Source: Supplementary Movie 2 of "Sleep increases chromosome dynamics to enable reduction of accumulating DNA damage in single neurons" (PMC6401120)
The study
The authors film fluorescently marked chromosomes in single cells of living zebrafish larvae, track how the marked spots move, and compare this movement, DNA double-strand breaks and neuronal activity between wakefulness and sleep.

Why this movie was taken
It belongs to the testing of the chromosome markers. It shows a single spinal cord neuron in a live larva (6 days post-fertilization; mounted in agarose and paralysed). Plasmids were expressed transiently under neuronal HuC:Gal4 control. Green: EGFP-Cenpa, zebrafish centromere marker. Red: dsRED-TRF1, human telomere marker. Large left panel: both channels merged; small right panels: green alone (top), red alone (bottom). Confocal, ×63 objective; the paper's standard recording is 50 z-stacks of 30 planes (0.3 µm apart) over about 9.5 min, in a field about 16.8 µm wide. No clock or scale bar is visible in the frames supplied, and the exact crop is not stated. Whether this was filmed by day or night is not stated; frames may be repeated.

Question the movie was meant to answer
Where do the two markers lie relative to each other in the nucleus, and how does each move over time?

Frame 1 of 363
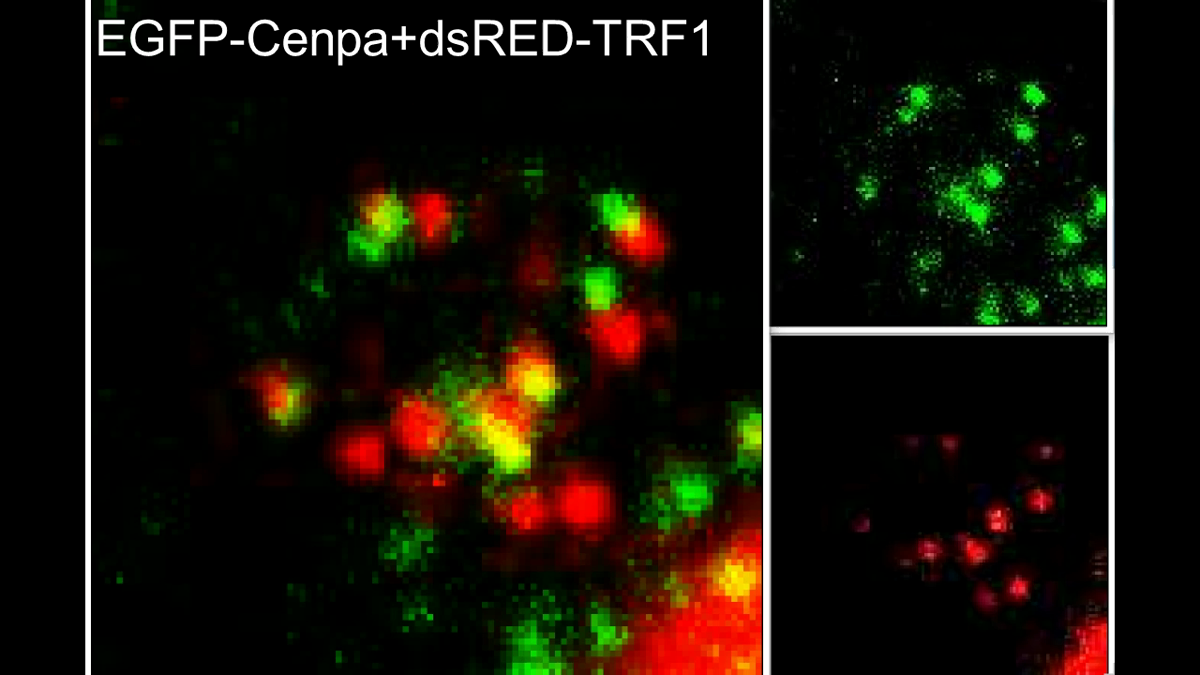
This is the interphase nucleus of a spinal neuron, which has presumably left the cell cycle, so its centromeres and telomeres serve here as landmarks on decondensed chromosomes. Cenpa, the histone H3 variant, sits in centromeric nucleosomes, and TRF1 binds the TTAGGG repeats at chromosome ends. In other nuclei such loci jiggle within small volumes, pushed by thermal and ATP-dependent forces and held back by the polymer, its neighbours and attachments to lamina or nucleolus. The movie asks how the two landmarks are arranged and how far each wanders.

At this moment both markers form discrete foci, about ten or so each, scattered through the nucleus with no polar separation of centromeres from telomeres. A diploid zebrafish nucleus has 50 centromeres and 100 telomeres, so many foci are probably clusters, though others may be too dim or out of view; tetrameric dsRED could also promote clumping. Several Cenpa foci lie directly beside TRF1 foci, and a few overlap, most clearly in the central group; this may mean shared clusters or merely loci closer than the optics can resolve. The broad, intense TRF1 signal at the edge is probably another strongly expressing cell or accumulated protein. One frame cannot show motion.

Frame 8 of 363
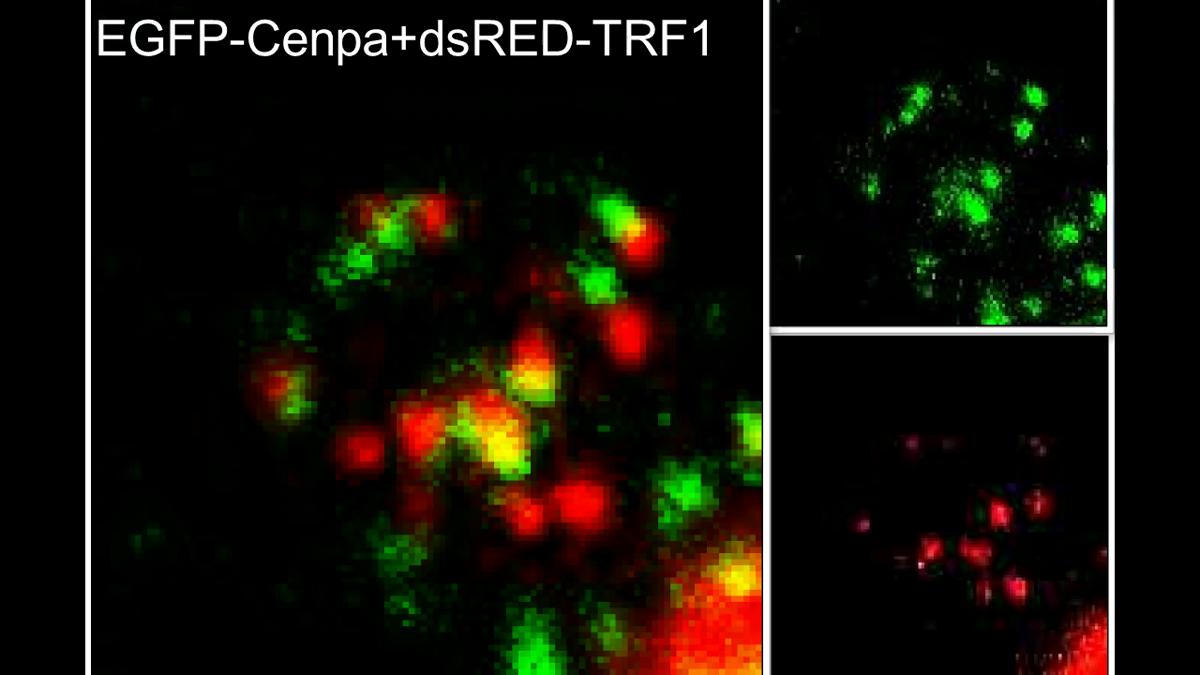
The chromosomes keep their overall layout while individual loci jiggle locally, as expected of tethered interphase chromatin. Nearly every focus can be followed, and most shift by less than about one focus diameter. Neighbours shift differently, so whole-nucleus drift alone does not explain this. The two TRF1 foci below the central group come together until they nearly merge, then separate again, so contact between telomere foci can be brief rather than a stable fusion. One TRF1 focus now stands clear of the Cenpa focus it first touched, while in the paired Cenpa foci at the nucleus's far side, the fainter one has stretched away from its partner.

The central Cenpa–TRF1 overlap and the outermost pair persist, which favours linked or shared clusters over chance alignment, though the interval is short. Thermal and ATP-dependent forces probably drive the jiggling. Changes in focus depth could mimic some of it, and no difference in mobility between the markers is evident yet.

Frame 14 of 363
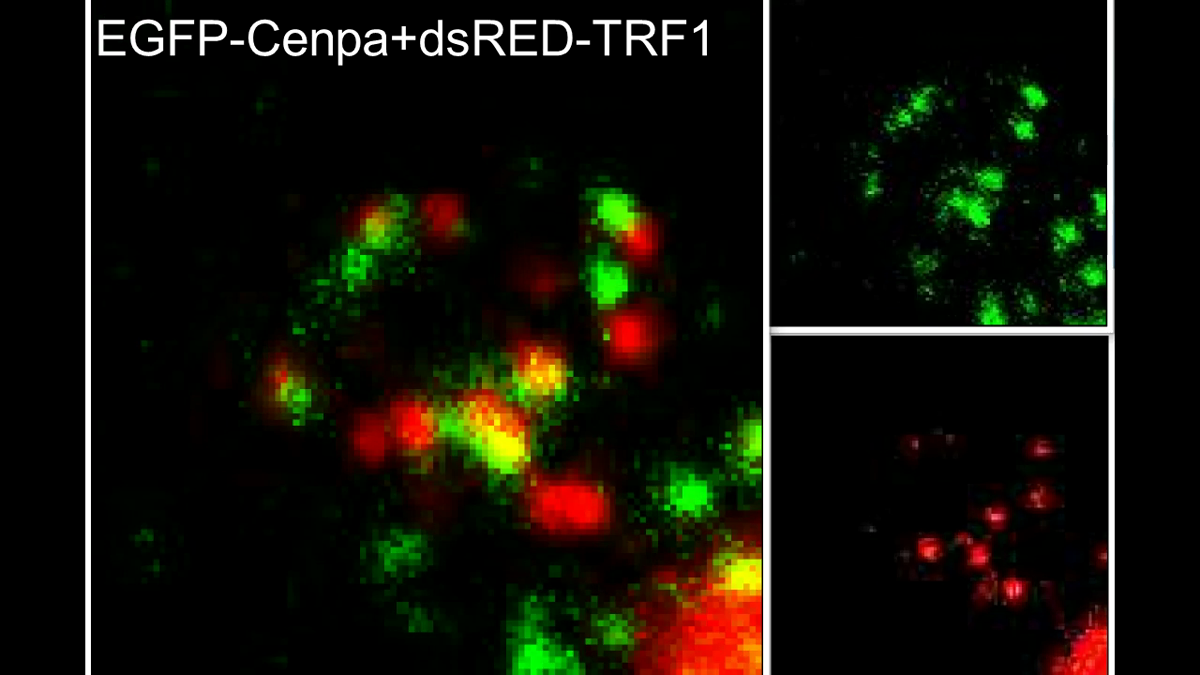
The chromosome ends keep making and losing contact inside a layout that otherwise holds. The two TRF1 foci below the central group, apart at the start, close up again into one elongated body. This second approach suggests they are confined close together and meet repeatedly, without showing that they bind. The two TRF1 foci on the opposite side of the central group also draw together until they touch.

Centromere–telomere spacing is equally flexible. In the upper central pair, TRF1 first sits mostly to one side of Cenpa, then comes to overlap it almost completely, while the larger overlap beside it persists. That fits loci joined by a pliable stretch of chromatin, or in neighbouring clusters, better than a rigid shared body. The paired Cenpa foci at the nucleus's far side also run together into a streak and then part again, so centromeres are not fixed anchors.

Random, tethered motion probably suffices, although overlap could hide separation in depth. Several images are repeats, leaving too few independent positions to compare marker mobility.

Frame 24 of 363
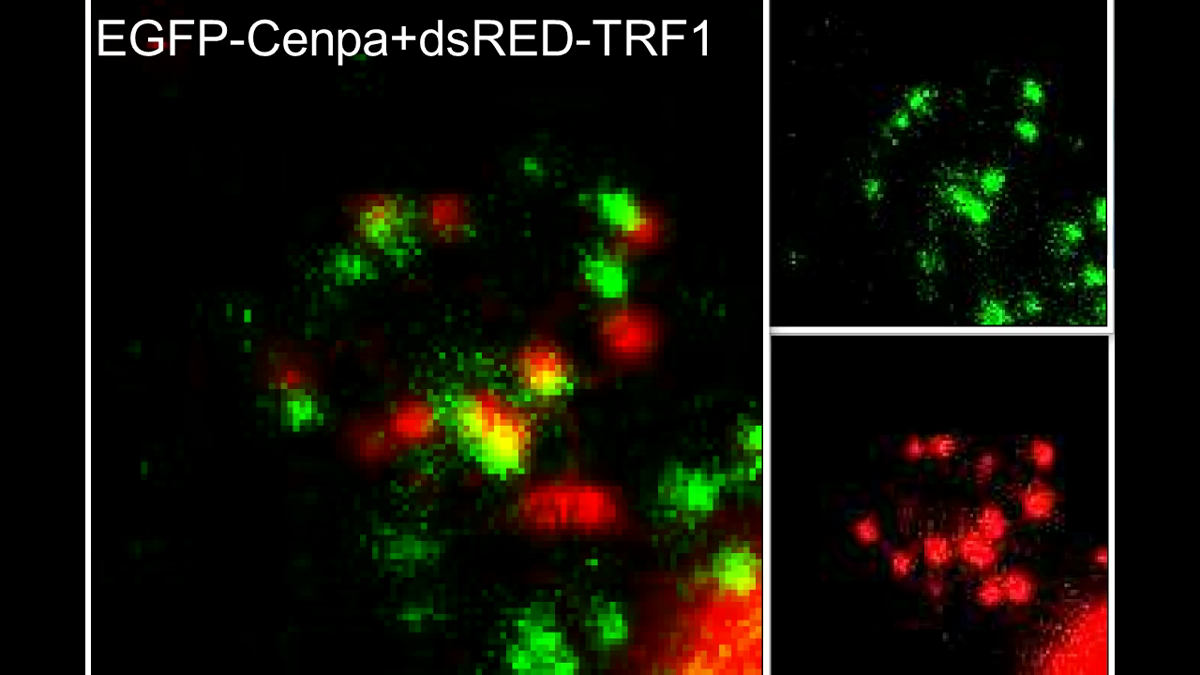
Centromeres and telomeres keep rearranging locally without leaving their neighbourhoods, so tethered motion still accounts for what we see. In the upper central pair, TRF1 and Cenpa slide from near-complete overlap back to partial overlap, with TRF1 again to one side. This reversal fits loci on a flexible link, or in adjacent clusters, rather than progressive fusion. The larger central overlap still holds, but in the outermost pair TRF1 moves off Cenpa until the two lie nearly end to end. At the nucleus's far edge, another TRF1 and Cenpa separate slightly, then draw back. The two TRF1 foci below the central group stay in contact while their shared, finally striped body lengthens, so motion during the scan may exaggerate it.

In the merge, TRF1 dims by about a fifth across the nucleus while Cenpa holds, which points to bleaching of the telomere marker. The sudden TRF1 brightening appears only in the single-marker view, and its layout resembles the merge's opening more than the present merge. That view has probably restarted and shows another moment, so telomeres need not have bound more TRF1. It does reveal foci that have since dimmed.

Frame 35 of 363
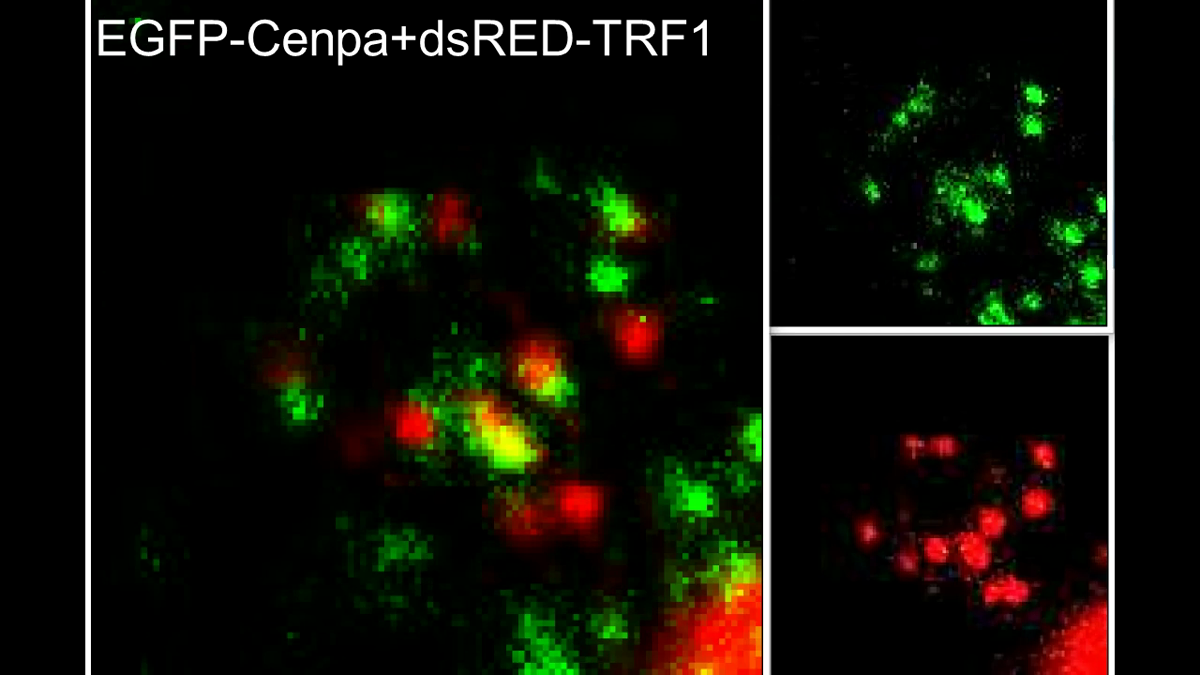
The telomere pair below the central group shows again that contact between chromosome ends is reversible. Its long shared TRF1 body first becomes lopsided, with one end staying bright and the other dimming, then resolves into two unequal foci that still touch. The TRF1-only view shows the opposite order, two lobes earlier and one body later, much as the merge did over its first frames, so the two views are not of the same moment and cannot check each other.

Beside the central group, the fainter TRF1 focus pulls clear of its brighter neighbour, blurs back towards it, then separates again but very dim. This back-and-forth suggests confined fluctuation rather than directed transport. TRF1 across the nucleus has fallen to about half its opening level while Cenpa has hardly changed, so bleaching contributes to the dimming, perhaps along with movement in depth.

The larger Cenpa–TRF1 overlap persists, while in the smaller pair TRF1 remains offset from Cenpa. Linkage or stable clustering therefore remains plausible for the larger overlap, with looser coupling in its neighbour. Neither marker is clearly more mobile.

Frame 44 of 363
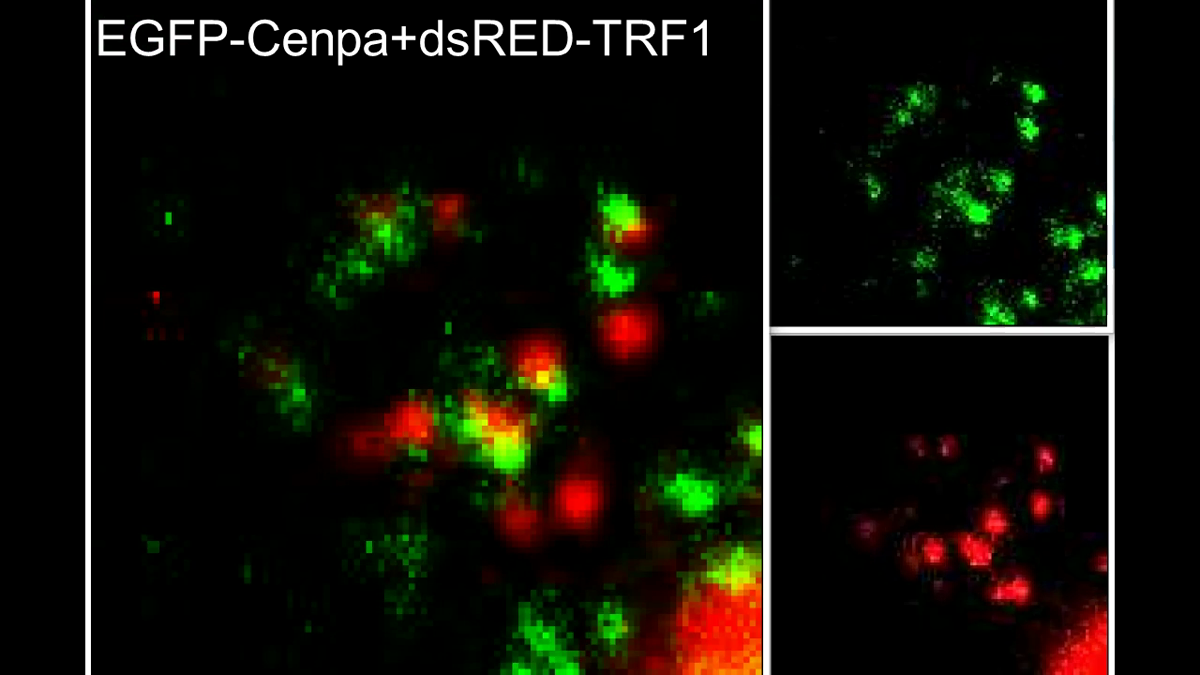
The most stable-looking centromere–telomere association now proves flexible too. In the larger central overlap, Cenpa and TRF1 go from covering each other almost fully to a polarised body, with Cenpa protruding at one end and TRF1 weighted toward the other; they still share a middle. My earlier contrast between a firm larger overlap and a looser neighbour is therefore weakened. The smaller pair stays offset in the same direction. A pair at the nucleus's rim carries TRF1 on the opposite side of its Cenpa, so a simple shift between channels is unlikely to explain everything. Flexible chromatin links or several loci rearranging within a cluster could.

Below the central group, the two TRF1 foci, touching at first, separate with a dark gap and stay apart, ending another contact. On the group's other side, the dim TRF1 focus nearly vanishes, then returns brighter against its neighbour. At that last position TRF1 brightens in nearly every focus and in the large mass at the edge, so its return reflects a change in the whole channel as much as movement in depth.

The general layout holds, consistent with confined motion, but repeated images leave only a few independent positions, too few to rank the markers' mobility.

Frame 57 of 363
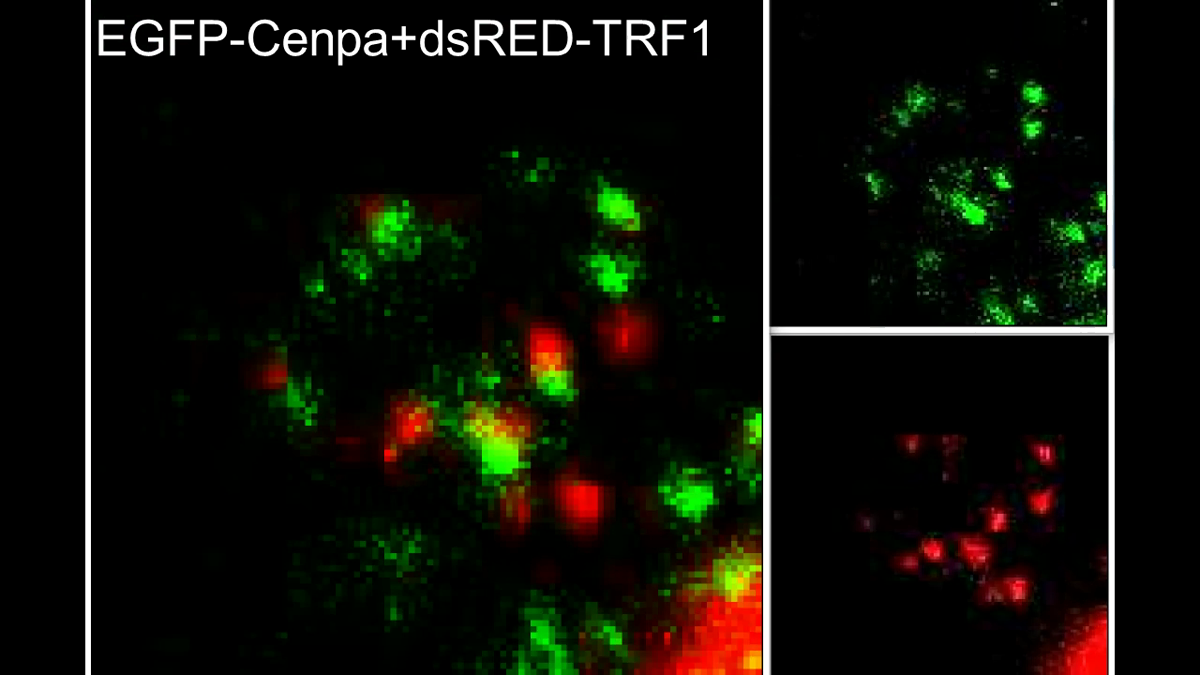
The chromosome ends show once more that they meet repeatedly without staying together. The two TRF1 foci below the central group start apart, approach until they touch, then part with a clear gap, so the separation in my last note was only a pause. Two loci tethered in neighbouring territories would meet by chance like this, with no need for binding.

The central Cenpa–TRF1 bodies are steadier. In the larger one, Cenpa stays at one end and TRF1 at the other across each new position, so the loci probably keep a preferred arrangement despite being flexible. The smaller pair stretches end to end but does not break.

In the outermost pair, TRF1 all but disappears beside its persistent Cenpa focus for one position, then returns at the next, clear of Cenpa. So quick a return makes movement in depth or noise likelier than TRF1 leaving the telomere. TRF1 at the far edge dims too and only partly recovers, as expected if bleaching adds to such flicker. Neither marker has wandered beyond its neighbourhood.

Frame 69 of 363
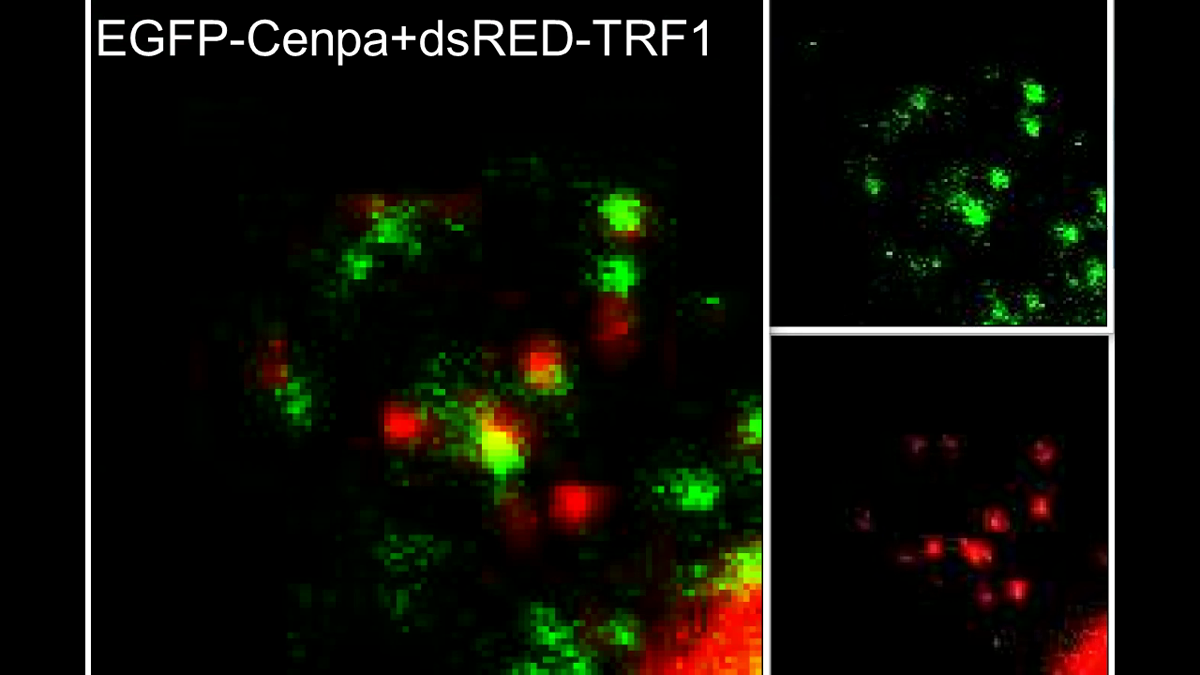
The centromere–telomere neighbours tighten and loosen without leaving their territories. The smaller central pair starts stretched end to end, keeps its offset through most of the interval, then draws together until TRF1 and Cenpa largely overlap. It is therefore extensible but returns to a compact state, as expected of loci on a flexible link or in adjacent clusters. In the larger body, overlap spreads, narrows to the earlier polarised arrangement, then spreads again, but TRF1 stays weighted to the same side of Cenpa throughout. Spacing thus fluctuates while orientation persists.

A TRF1 focus beside the far paired Cenpa foci closes its gap with the nearer one early and remains next to it, while dimming and elongating, probably partly through movement in depth. This could be a chance encounter rather than a new association.

Below the central group, the TRF1 pair completes another approach, contact and separation, again favouring confined, reversible motion. Repeated images leave only about five independent positions, still too few to rank the markers' mobility.

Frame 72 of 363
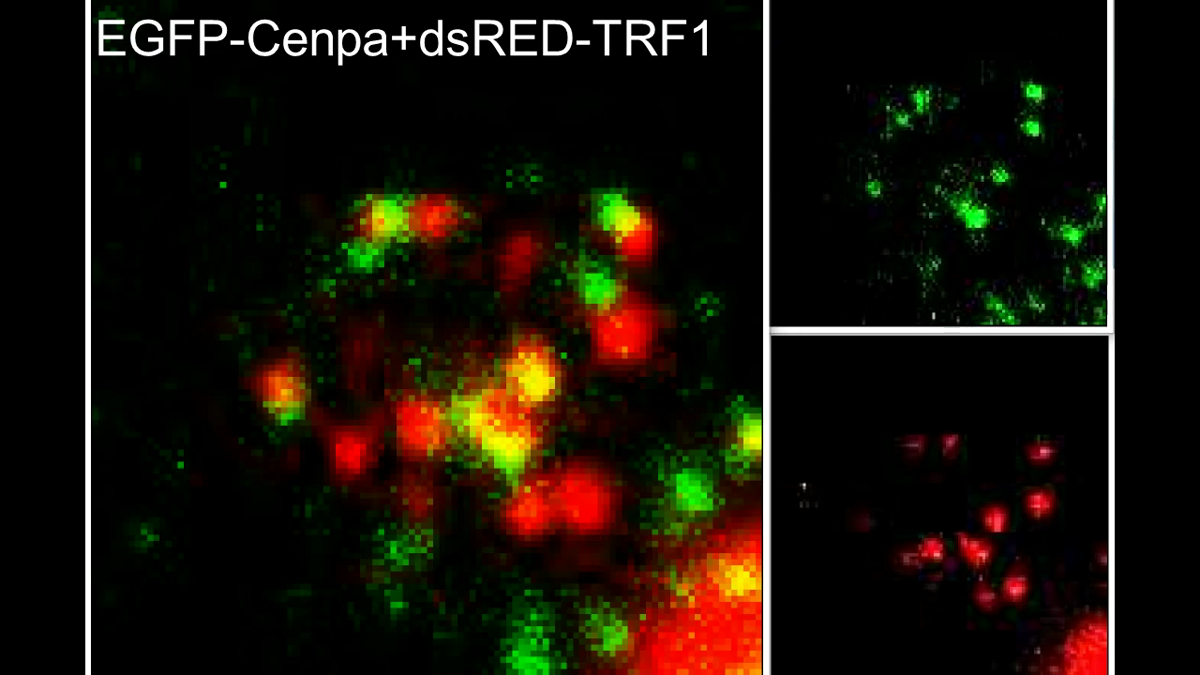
The telomeres are unlikely to have recruited more TRF1 here: nearly every TRF1 focus in the merge brightens in a single step, more than threefold across the nucleus, and Cenpa brightens by more than half. The new arrangement is the one the TRF1-only view showed when it jumped at frame 24, so the merge has almost certainly restarted at the beginning of the recording, and the two views run out of step. The bright start implies that the steady TRF1 fading until now was largely bleaching, faster for the dsRED marker than for EGFP, and it restores telomere foci that had become hard to see, including one between the outermost pair and the central group.

This step therefore compares the recording's end with its start. In the outermost pair Cenpa and TRF1 go from offset neighbours to a large overlap, and the smaller central pair from partial to almost complete overlap. One far Cenpa focus lies about two-thirds of a focus width further toward the nuclear interior. Even over the whole pass such clear foci shifted by less than their own width, as expected of tethered chromatin. The step does not measure speed, and the touching TRF1 pair below the central group is not a new contact.

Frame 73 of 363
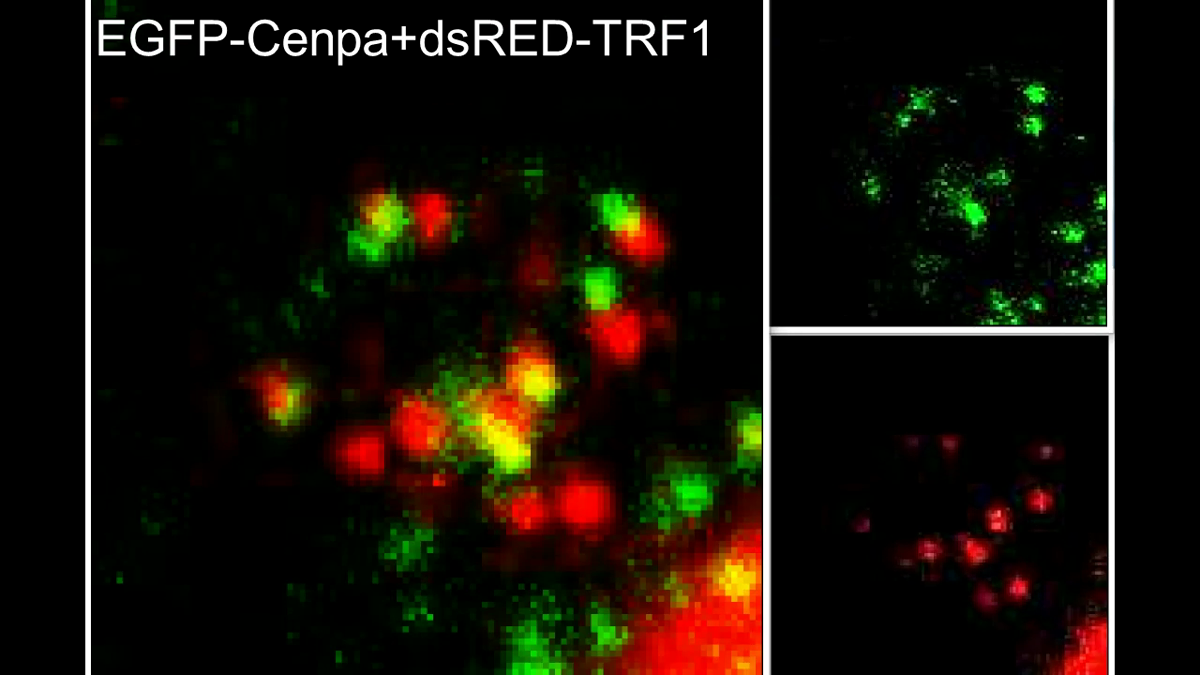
The loci make one small step, and the arrangement they reach is the one that opened the movie, so the restart is confirmed: this is the start of the same recording, one position before frame 1. In the outermost pair, TRF1 and Cenpa go from stacked to partly side by side, and in the smaller central pair TRF1 extends to one side of Cenpa. The larger central body keeps its order, with Cenpa weighted toward the same flank. At the nucleus's far side, the paired Cenpa foci draw together. The step moves neighbours differently, so whole-nucleus drift does not account for it. How long it took is uncertain: about 11 s if every recorded stack is shown at the standard rate, longer if some were left out. Either way, thermal and ATP-driven jiggling within tethers could cover such sub-focus distances.

TRF1 stays bright in the merge, as the start of a pass should be. The TRF1 pair below the central group parts slightly, its dark gap deepening although brightness has dropped only a little. The TRF1-only view is at another point in the recording and cannot confirm this.

